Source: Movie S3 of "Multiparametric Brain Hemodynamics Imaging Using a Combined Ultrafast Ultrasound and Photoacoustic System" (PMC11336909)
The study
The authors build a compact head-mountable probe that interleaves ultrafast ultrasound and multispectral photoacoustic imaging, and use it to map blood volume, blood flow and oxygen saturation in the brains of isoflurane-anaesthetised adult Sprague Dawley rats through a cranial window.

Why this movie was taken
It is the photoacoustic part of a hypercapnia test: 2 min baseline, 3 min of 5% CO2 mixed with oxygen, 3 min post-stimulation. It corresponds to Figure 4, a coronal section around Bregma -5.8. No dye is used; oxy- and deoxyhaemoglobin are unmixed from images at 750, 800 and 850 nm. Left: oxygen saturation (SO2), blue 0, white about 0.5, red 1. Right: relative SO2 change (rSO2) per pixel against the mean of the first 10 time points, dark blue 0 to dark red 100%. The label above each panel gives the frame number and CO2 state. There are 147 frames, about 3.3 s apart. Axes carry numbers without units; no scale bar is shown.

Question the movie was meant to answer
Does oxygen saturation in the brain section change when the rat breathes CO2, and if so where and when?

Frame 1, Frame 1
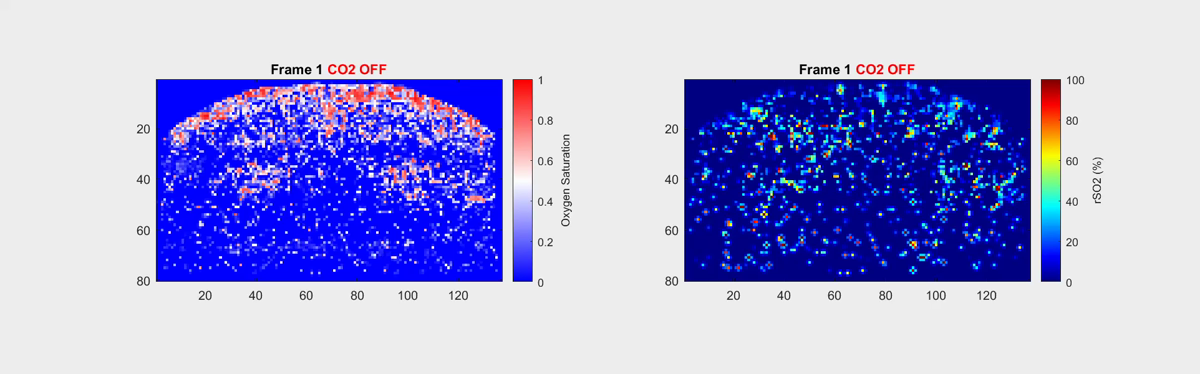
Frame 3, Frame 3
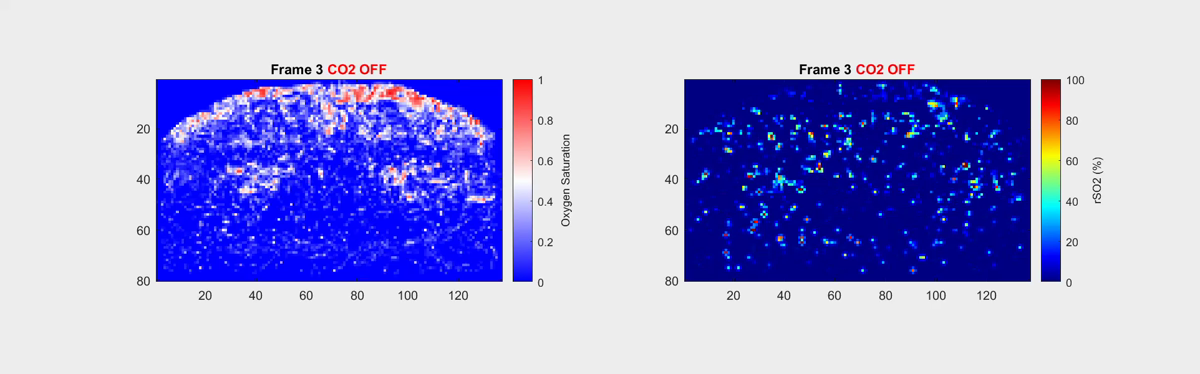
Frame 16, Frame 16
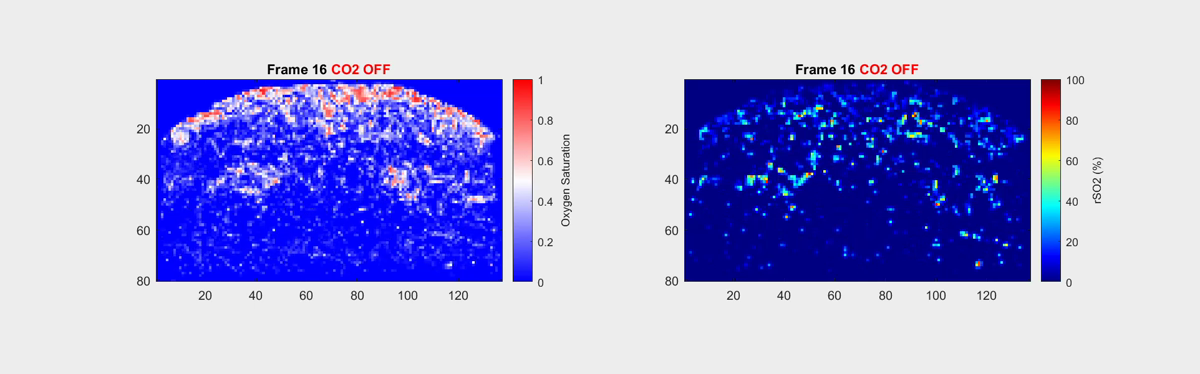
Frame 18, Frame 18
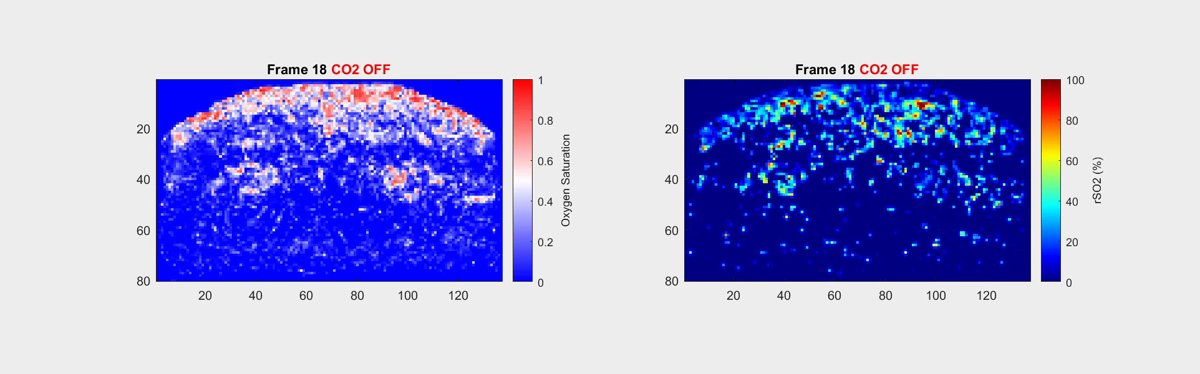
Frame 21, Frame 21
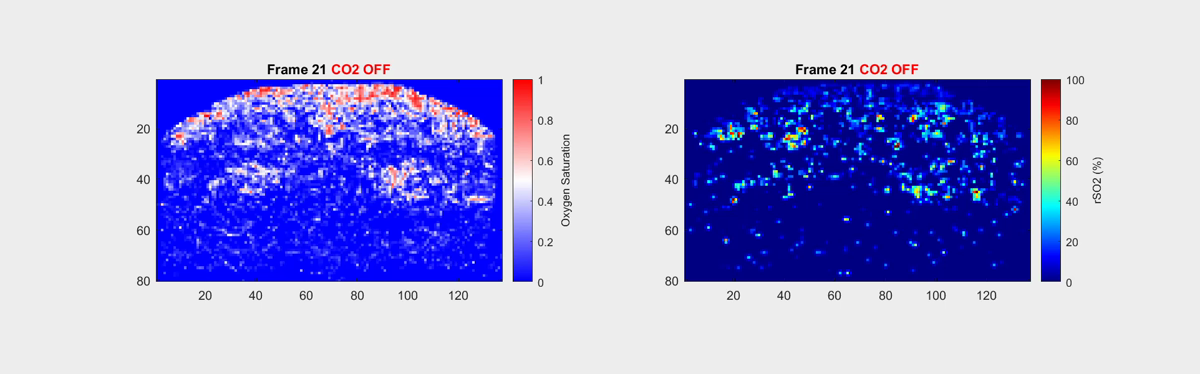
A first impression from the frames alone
The first SO2 map is almost all-or-none, so later graded saturation may partly encode how often unmixing succeeds. Frame 1 shows isolated well-oxygenated pixels beside pixels at zero, with few intermediate values. By frame 3 the same tissue has graded values. This suggests that single estimates are clipped at zero or rejected and then averaged over time. If so, mean SO2 depends on signal strength as well as oxygen: more haemoglobin or laser energy would make more estimates pass and raise apparent SO2. That offers one explanation for part of the raised CO2 floor (volume roughly doubles), for shared swings without flow, and for low mean cortical values of about 0.33-0.44. The processing is inferred, not stated in the background.

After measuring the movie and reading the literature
First oxygen map is odd; later ones graded
In this one movie, the patchy first oxygen map comes from one odd first time point spread into the next frame by a running average the paper does not mention; later single time points are graded but many pixels sit at zero, so apparent oxygen mixes how many pixels are above zero with how high they read.

The question is whether graded oxygen maps in this rat brain are built from all-or-none estimates, so that 'more oxygen' could mean 'more successful estimates'. The decisive test, unmixing raw wavelength images without clipping and against amplitude, cannot be run from the movie. All results are from one movie of one animal.

The observation holds. Frame 1 has 58% of tissue pixels at zero and few low values (7.0% at 0.1-0.2); frame 3 has 47% and 13%. Deep-pixel noise has autocorrelation 0.67, 0.33, 0 and a spectral null near a third of the frame rate, so the movie is a three-frame running mean, two frames at each end. The paper's text mentions no such smoothing for SO2.

Undoing the mean shows that time point 1 is the odd one: 14-38% of its non-zero values fall at 0.1-0.4, and 0 of 134 other time points is that low in any region (102 non-zero pixels in all, low-signal pixels only). The last time point, the mirror edge, is graded. So averaging all-or-none maps does not make the later grading. Why time point 1 differs is untested.

Part of the first reader's idea survives, more than I first allowed. Even averaged frames are zero in 73% of deep, 42% of mid-depth and 13% of cortical baseline pixels. Non-negative least squares, stated in the Methods, probably makes this floor. In recovered single cortical maps the share of pixels above zero carries about 45% of the log CO2 rise and 46% of the swing variance. The recovery invents some zeros (0.6-15% in simulation), and a true oxygen rise would also lift pixels off the floor, so these shares do not name a cause.

There is a rise within non-zero pixels too. Of 1,095 cortical pixels chosen from early baseline only, 958 rise with CO2 (held-out baseline 0.474, CO2 0.593, after 0.543). In the strictest set, 38 of 700 pixels never zero in single maps, the rise is only 0.660 to 0.717; these pixels also start nearer the ceiling. Swings hardly follow blood volume (r=0.13), but laser-energy drift is untested, and a toy simulation gives noise bias of either sign.

Practical note: the published baseline is time points 1-10, when the cortical mean is 0.269, against 0.299 in frames 11-36. The later baseline gives +37% rather than +52% for CO2; dropping frames 1-2 alone gives +58%.

This is a processing artefact with a quality-control lesson. Bias from noise-dominated pixels in mean photoacoustic SO2 is already described (PMC13595085).

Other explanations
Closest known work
Nearest opened: PMC13595085 (passages; dated 2026): noise-dominated pixels bias region-averaged photoacoustic SO2 and dilute real changes; masking restores sensitivity. Same: low-signal pixels contaminate mean SO2. Differs: a masking method, not a zero pile-up, first-time-point anomaly or temporal smoothing, and not this dataset. What is left as new is only a dataset-specific quality-control note.
Not opened (search abstracts only): PMC7985523, PMC13334587, PMC11151660: linear unmixing gives inaccurate SO2, partly from wavelength-dependent fluence; abstracts do not address pass rate.
PMC11336909 (source; opened).

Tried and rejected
Trailing mean and 5-point end-tapered smoothing: carry-over slopes and spectral null do not fit. 3S3-2S2 gives impossible negatives (to -0.56 deep) while 3S2-2S1 stays within -0.10 to 0.80 there; in cortex and mid-depth 3S2-2S1 also has rare impossible values (to -1.60 and -0.26; 0.2-0.7% of pixels below -0.1), probably colour-decoding errors. 
My first 'always above zero' test (986 pixels) selected pixels using the CO2 period itself; replaced by baseline-only selection. My first swing share (17%) used averaged frames; single maps give 46%. 
False zeros of the deconvolution: simulated data with no zeros return 0.6-15% zeros, worst at low SO2 and high noise, so the single-map zero shares are upper-side estimates; the displayed zero shares do not depend on it. 
Right-panel values matched the left panel poorly pixel by pixel (r 0.5-0.65) and were not used. The 0.5 cliff in histograms occurs in all frames and was given no weight.

